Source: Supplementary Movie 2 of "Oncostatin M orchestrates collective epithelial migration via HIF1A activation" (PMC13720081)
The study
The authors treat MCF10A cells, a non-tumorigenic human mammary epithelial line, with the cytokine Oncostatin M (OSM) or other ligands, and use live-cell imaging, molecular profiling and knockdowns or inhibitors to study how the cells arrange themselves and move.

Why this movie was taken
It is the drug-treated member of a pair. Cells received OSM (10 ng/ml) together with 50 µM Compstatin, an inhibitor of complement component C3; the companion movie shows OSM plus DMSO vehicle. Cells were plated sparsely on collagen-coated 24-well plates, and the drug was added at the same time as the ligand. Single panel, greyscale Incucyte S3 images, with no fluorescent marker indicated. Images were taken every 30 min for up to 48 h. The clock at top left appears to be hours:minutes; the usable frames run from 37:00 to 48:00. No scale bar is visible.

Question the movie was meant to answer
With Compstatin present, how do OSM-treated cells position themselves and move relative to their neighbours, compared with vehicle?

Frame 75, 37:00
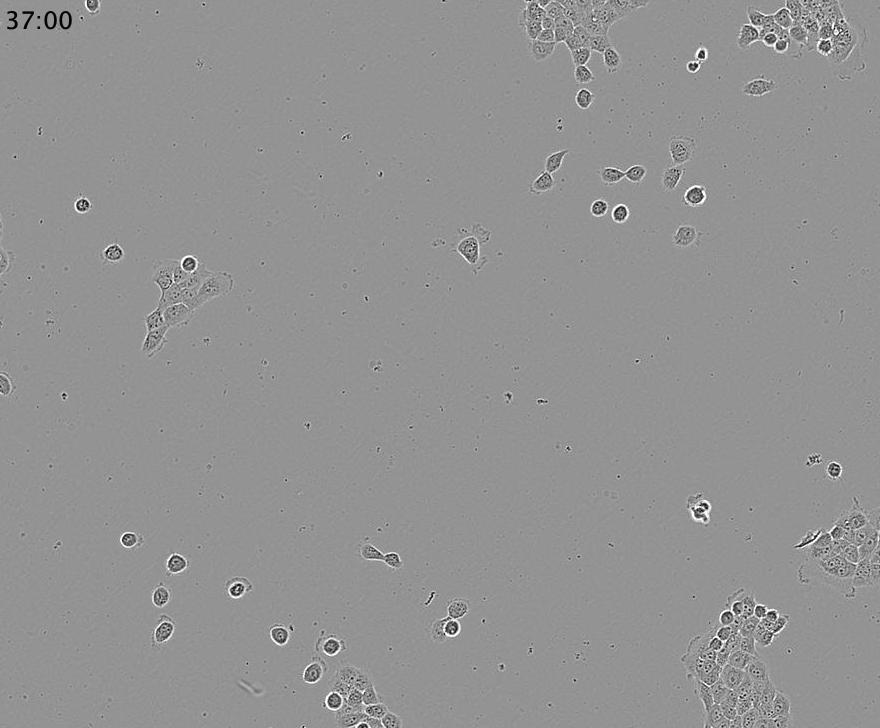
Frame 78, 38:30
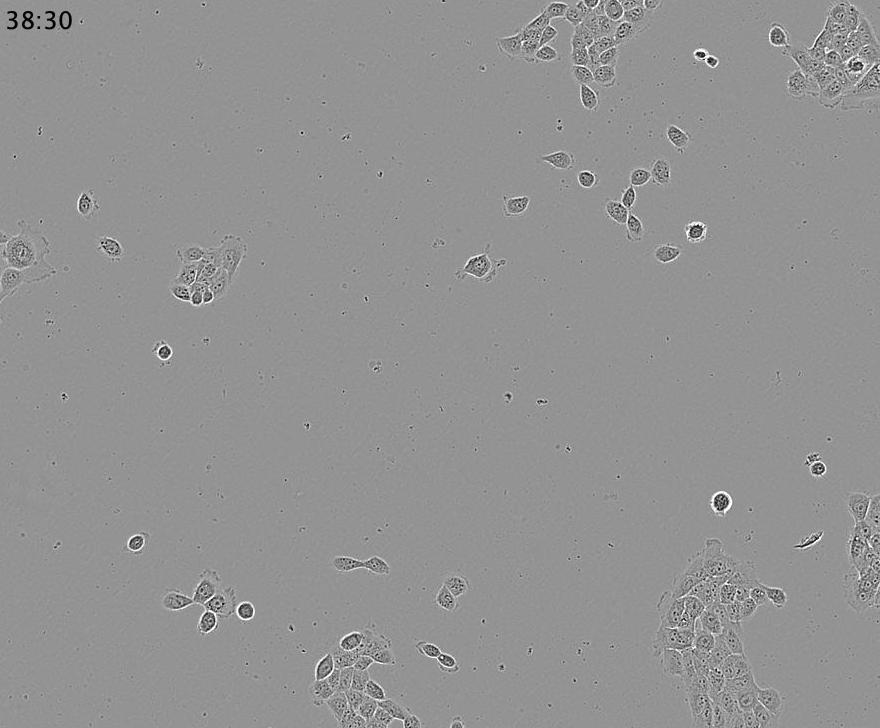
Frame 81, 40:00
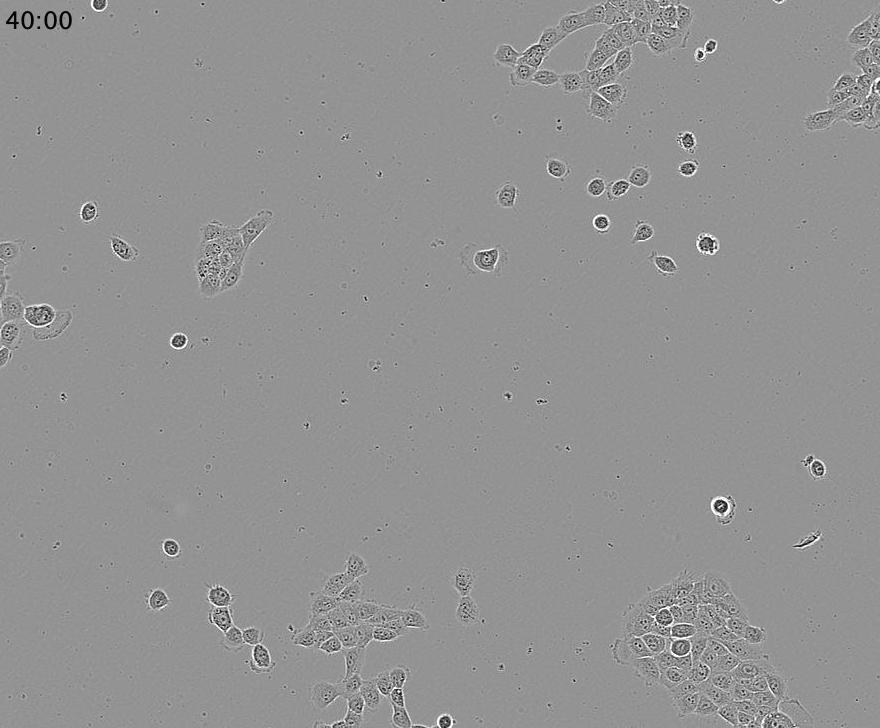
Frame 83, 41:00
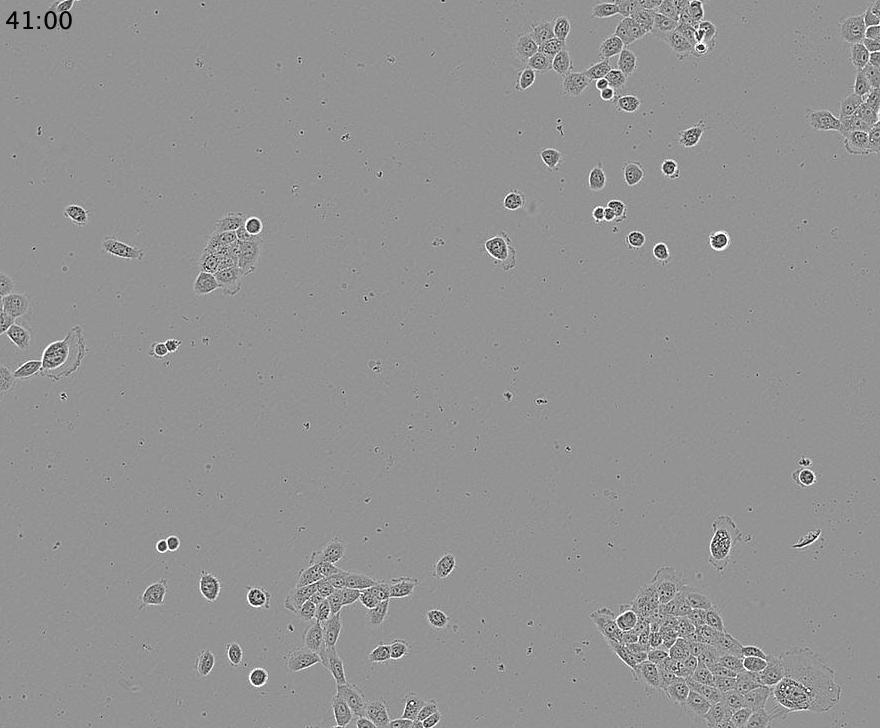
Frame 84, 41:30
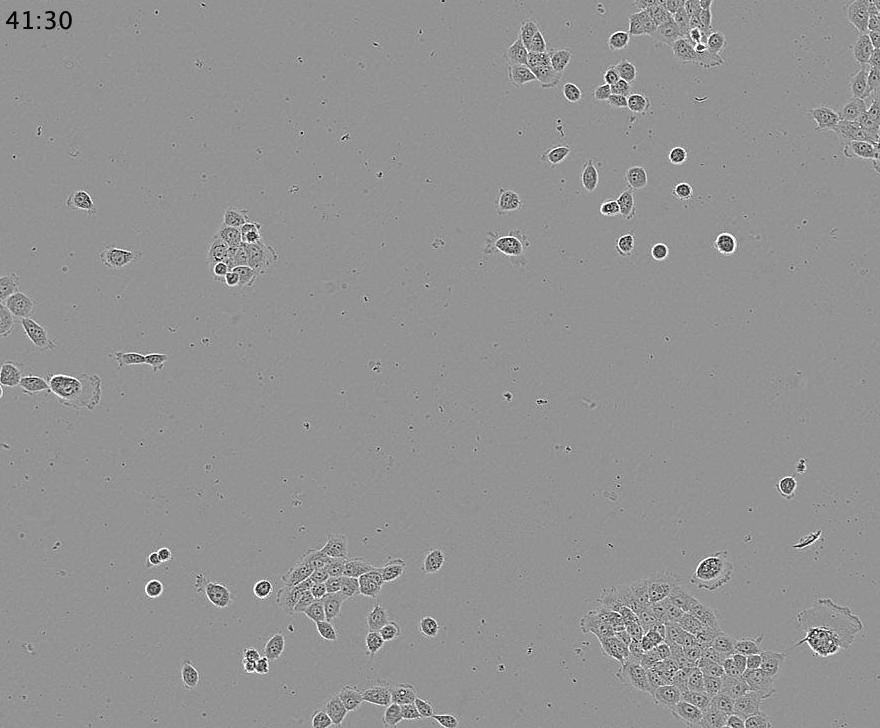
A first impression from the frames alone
Singles and packed islands coexist under Compstatin, and singles become more numerous. Seen: dense cores mostly hold while singles, pairs and loose chains persist and appear to multiply up to 48:00. My earlier notes put single-cell-sized objects at about 16 at 37:00 and 28 at 48:00, and falling to 2-4 in vehicle. Inference: C3 activity may help retain cells at island margins or in small contacts more than it supports packed cores. The evidence is one field per condition, and cell-covered area differs.

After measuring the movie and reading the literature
Lone cells persist beside clusters under Compstatin
In one filmed field of breast epithelial cells given Oncostatin M plus a complement C3 blocker, lone cells kept pace with the growing population beside packed clusters, whereas in the single matching vehicle field nearly all cells ended in clusters; why they differ could not be settled.

What could not be shown comes first: no measured step explains why the two fields differ. Sister separation did not differ clearly, an automatic capture count went the opposite way and was unreliable, and vehicle gave almost no encounters to compare.

In the one Compstatin field, lone cells, pairs and loose chains live beside packed islands to 48 h, whereas in the one vehicle field almost every cell ends in an island. Isolated objects average 13 then 23 with drug between 37-39 h and 46-48 h, and 3.4 then 1.6 in vehicle. The drug-field rise holds in 6 of 6 cut-offs, so the first reader's counts are broadly right.

Two corrections follow. Singles only keep pace with growth: their share of cell-covered area is flat, about 0.10 to 0.11, with no trend in 6 of 6 cut-offs. The difference from vehicle is a level already set by 37 h; the later vehicle fall in count is significant in just 1 of 6. And cores do not all hold: 2 of 3 followed islands persist, but the top one breaks into chains, pairs and singles, partly leaving the frame.

Division of singles supplies new singles: 8 of 12 assessable isolated sister pairs part within about 6 h with drug, but 3 of 6 do so in vehicle (p=0.63). In sampled strips, 4 of 4 clear contacts between dispersed drug-field cells parted within about 2.5 h, while 3 of 3 joins to islands or clusters lasted. The only clear vehicle encounter also parted. The join count was 96 of 231 with drug and 16 of 63 in vehicle, with many false joins on inspection. Short contacts among dispersed cells are therefore seen with drug; that the drug causes them is untested.

Lower density is unlikely, since covered area is larger with drug at the end. Founder or field variation remains a strong rival: two pairs born at frame 15 in the same drug field behaved oppositely. A non-specific peptide effect is open too, given rounder and some blebbing cells.

The paper already reports the average: wider neighbour distance and less coordinated motion, n=3, p=.056 for clustering at this dose, and it discusses co-attraction and adhesion. Fig. 4 was not available. C3a-dependent cohesion is known in neural crest, and complement genes track with clustering in MCF10A. What is left as new is a description of one field, so interest is low.

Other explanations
1) Founder or clonal variation, or a chance difference between two fields (35-40%). FOR: two pairs born at frame 15 in the same drug field differ, one together >=6 h, one apart in 30 min (n=2, lineages not tracked to the end); 3 of 6 vehicle sister pairs also part. AGAINST: the paper's n=3 replicates go the same way, though p=.056 at this dose. 
2) Growth alone: explains the rise in number in the drug field (flat share, 6 of 6 cut-offs), not the difference from vehicle. 
3) Non-specific effect of 50 uM peptide on spreading, or toxicity (20-25%). FOR: rounder bright-haloed cells and some blebbing, no inactive peptide in the Methods passages read. AGAINST: cells keep dividing. 
4) First reader's margin-specific loss with cores spared (about 15%). FOR: 2 of 3 islands persist; 3 of 3 sampled island joins last. AGAINST: 1 of 3 islands breaks up; no vehicle comparison of margins. 
5) Loss of C3a co-attraction (about 15%). No receptor or C3a data; directional approach not measured. AGAINST: drug-field cells do meet. 
6) Immigration at the edges: seen at left, size unmeasured.

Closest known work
Nearest: PMC13720081 (source, opened; preprint PMC12485869, opened): same movie, reduced clustering reported as an average. Left as new: only the description that singles hold a constant share beside packed islands, in one field. 
PMC3272547 (opened): C3a/C3aR co-attraction keeps neural crest clusters together; blocking it raises dispersion, and control but not C3aR-depleted singles near a cluster turn and often join it. Differs: Xenopus, mesenchymal, no Compstatin or OSM. 
PMC12496203 (opened): OSM lowers neighbour distance in MCF10A, and complement-activation genes are enriched among those tied to small distance; correlation, no C3 block. 
PMC4131020 (MCF10A E-cadherin loss; search abstract only, not opened).

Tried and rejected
Segmentations 1 and 2 discarded (debris as singles; dilated halos). Automatic division finder flagged debris and non-divisions, so strips were read by eye. Drug-specific sister separation: not supported, 8/12 v 3/6, p=0.63. Reduced capture with drug, my earlier reading: withdrawn; the automatic join count pointed the other way (96/231 v 16/63, p=0.02) and failed its own spot check. Contact-lifetime comparison: 41 candidate encounters with drug but 8 in vehicle, nearly all of those not real encounters, so no comparison possible. Low density: area is higher with drug. Rising share of singles: rejected.

